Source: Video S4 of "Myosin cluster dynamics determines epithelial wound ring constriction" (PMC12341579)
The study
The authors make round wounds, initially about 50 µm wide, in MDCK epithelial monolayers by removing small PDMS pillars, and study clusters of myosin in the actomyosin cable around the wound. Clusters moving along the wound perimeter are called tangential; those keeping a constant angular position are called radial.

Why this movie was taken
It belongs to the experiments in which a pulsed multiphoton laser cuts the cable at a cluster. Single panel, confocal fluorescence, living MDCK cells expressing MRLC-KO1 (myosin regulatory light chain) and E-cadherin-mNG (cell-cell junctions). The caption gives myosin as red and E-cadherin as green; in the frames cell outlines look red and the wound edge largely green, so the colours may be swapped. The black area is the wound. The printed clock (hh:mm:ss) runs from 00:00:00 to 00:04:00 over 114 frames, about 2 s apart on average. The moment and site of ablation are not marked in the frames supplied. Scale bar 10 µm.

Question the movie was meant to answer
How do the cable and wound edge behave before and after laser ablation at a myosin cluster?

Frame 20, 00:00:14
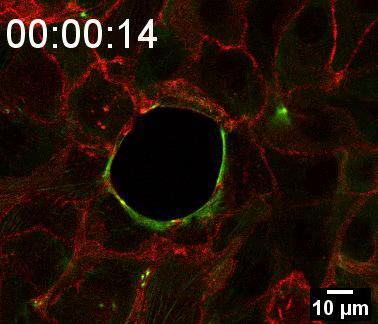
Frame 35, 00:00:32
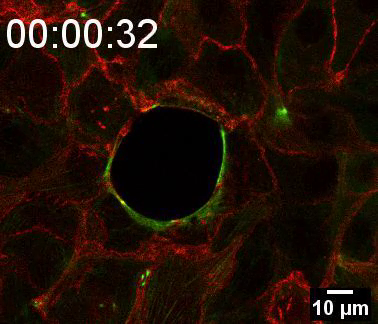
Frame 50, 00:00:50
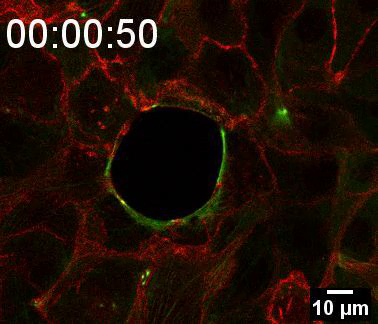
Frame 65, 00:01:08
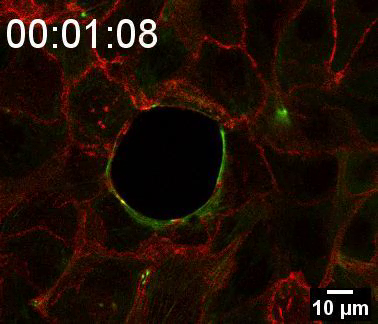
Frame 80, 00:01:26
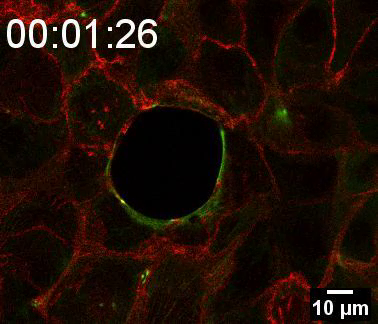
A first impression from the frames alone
The uncut neighbouring cable segment progressively loses myosin after the cut. Seen: MRLC in the cell below the cut starts near parity with the right flank. It fades over about two minutes and is still very weak at the end, although the right flank and lower margin stay bright at the restored settings. The adjoining cut segment regains MRLC meanwhile. Known: myosin accumulation can depend on tension. Inference: losing load across the shared junction may make the neighbour disassemble its cable over minutes, so damage spreads biochemically beyond the mechanically recoiled zone. A focal tilt is the main alternative, because E-cadherin dims there too.

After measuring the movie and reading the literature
Myosin fades beside one cut cable segment
After a laser cut the contractile cable of one cell at a wound's edge, the cable of one uncut neighbour lost more than half of its myosin, relative to the far rim, over two minutes, but this was seen on 1 of 2 flanks of one wound and in 0 of 2 other ablation movies, so what caused it is untested.

What this movie cannot settle comes first. There is no z-stack, no off-cable laser control and no measure of tension, actin or RhoA here, and the one repeat I could try failed: 0 of 2 other ablation movies (mmc6, mmc8) show the effect in the minutes tested. What remains is one segment, on 1 of 2 flanks, of one wound.

A wound in an MDCK sheet is rimmed by a myosin cable running from cell to cell. The cable is cut at upper left between frames 9 and 10. In the uncut cell just below, raw MRLC falls to 0.29 of its early value in two minutes, against 0.60-0.69 at the right and bottom, which is roughly bleaching. Relative to the far rim the segment read 1.46 before the cut, 1.29 just after, 0.53 at two minutes and 0.41 in the last five frames. The fall is gradual and its cut-side end leads. So the observation stands.

Focus is the main optical worry. The E-cadherin peak there falls no more than at the right flank (0.84 against 0.81) and the myosin line does not blur. Yet E-cadherin in a wider band does fall, and the view was shifted or reset before frame 8 and after 109. Tilt is unlikely, not excluded.

Uncut rings give a moderate control. On the same normalisation this segment drops to 0.53-0.59, while mmc4 never fell below 0.70 in 2.3 minutes; by 4-6 minutes it did reach 0.54-0.56. Chance is therefore still a serious rival.

The first reader's idea was that the neighbour unloads and takes its cable apart. The cable's high turnover in the source paper (Fig S3C) makes this possible. Against it, the other direct neighbour holds at 0.98-1.09. In mmc6 one flank dips only later. I give unloading about 35%, with a damage signal, coincidence and focus sharing most of the rest. The claim that the cut cell recovers while the neighbour does not is also weaker than stated: its gap regains only 0.30-0.41 of pre-cut myosin.

The source figures and passages I opened (Figs 1, 3, S3) do not report this. The principle is known: a review I opened, PMC12448320, says that tension maintains myosin in the fly wound cable, most strongly in direct neighbours, citing Kobb 2017, which I could not open. What may be new is a one-sided mammalian instance, seen once.

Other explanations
1. Local focus or tilt (about 15%): wider-band E-cadherin falls and focus was reset twice. Against: E-cadherin peak falls no more than at the right flank, MRLC peak does not broaden, sharpness at left 0.089 -> 0.092. MRLC and E-cadherin may lie at different heights, so not excluded.
2. Spontaneous loss coinciding with the cut (about 22%): one event. Uncut windows do not drop as far in 2-3 min, but they overlap, sample two movies and few cells, and slower drops to 0.54-0.56 exist by 4-6 min.
3. Diffusible damage signal such as calcium or ATP (about 15%): timing fits; the unaffected other flank is against it. Not measured.
4. Off-target laser damage to this cell (about 5%): would be expected at once, whereas loss lags.
5. Myosin sliding out of the segment (about 5%): radial sum 905 -> 338 with no matching gain next door.
6. Bleaching alone (under 3%): ring-wide factor about 0.65, segment 0.29.
Tension loss (about 35%) and rivals 2-4 are not separable in these files.

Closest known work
Nearest paper opened: PMC12448320, a review (passages). It states that laser ablation in the Drosophila wound cable shows tension is necessary and sufficient to maintain and stabilise myosin, with a stronger effect on directly neighbouring junctions, citing Kobb et al. 2017 (J Cell Sci; not found in my PMC searches, not opened). Same: wound cable, cut, myosin of direct neighbours. Differs: fly embryo, not MDCK. Left as new: only a possible mammalian example that is one-sided, from one wound.
The same review cites Fernandez-Gonzalez 2009 (tension guides myosin turnover in germband cables) and Wang 2023 (pupal boundary tension generated cell autonomously); neither opened there. PMC10022687 appeared in search listings only.
PMC12951602 and PMC13016479 (passages): no neighbour myosin result in what I read. Source PMC12341579: not reported in what I read.

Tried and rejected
Whole-run mmc4 control gave 1.75-3.7% of windows below 0.49; its kymograph shows rim tracking failing at the start and later, so I restricted it, after seeing this, to frames 29-110. An earlier comparison of 0.41 with these controls mixed two normalisations; like for like it is 0.53-0.59. Hole area changes under 3% and is uninformative. Left radial fibres in the fading cell dim early (14.9 -> 8.5) and read 30-40 after frame 110; not used as support. The distant aster dims to about 0.75, no more than bleaching. mmc6 rim-median values overstate its flanks' gain because the cut lowers the median; raw 154-198 deg windows are 0.61-0.82, near the rest of the rim, and post/pre there is 0.55-0.67, the lowest of the ring. Recovery of the cut cell: the gap windows return to only 0.30-0.41 of their pre-cut value, little above the neighbour's 0.28, so "the adjoining cut segment regains MRLC" is only partly supported.

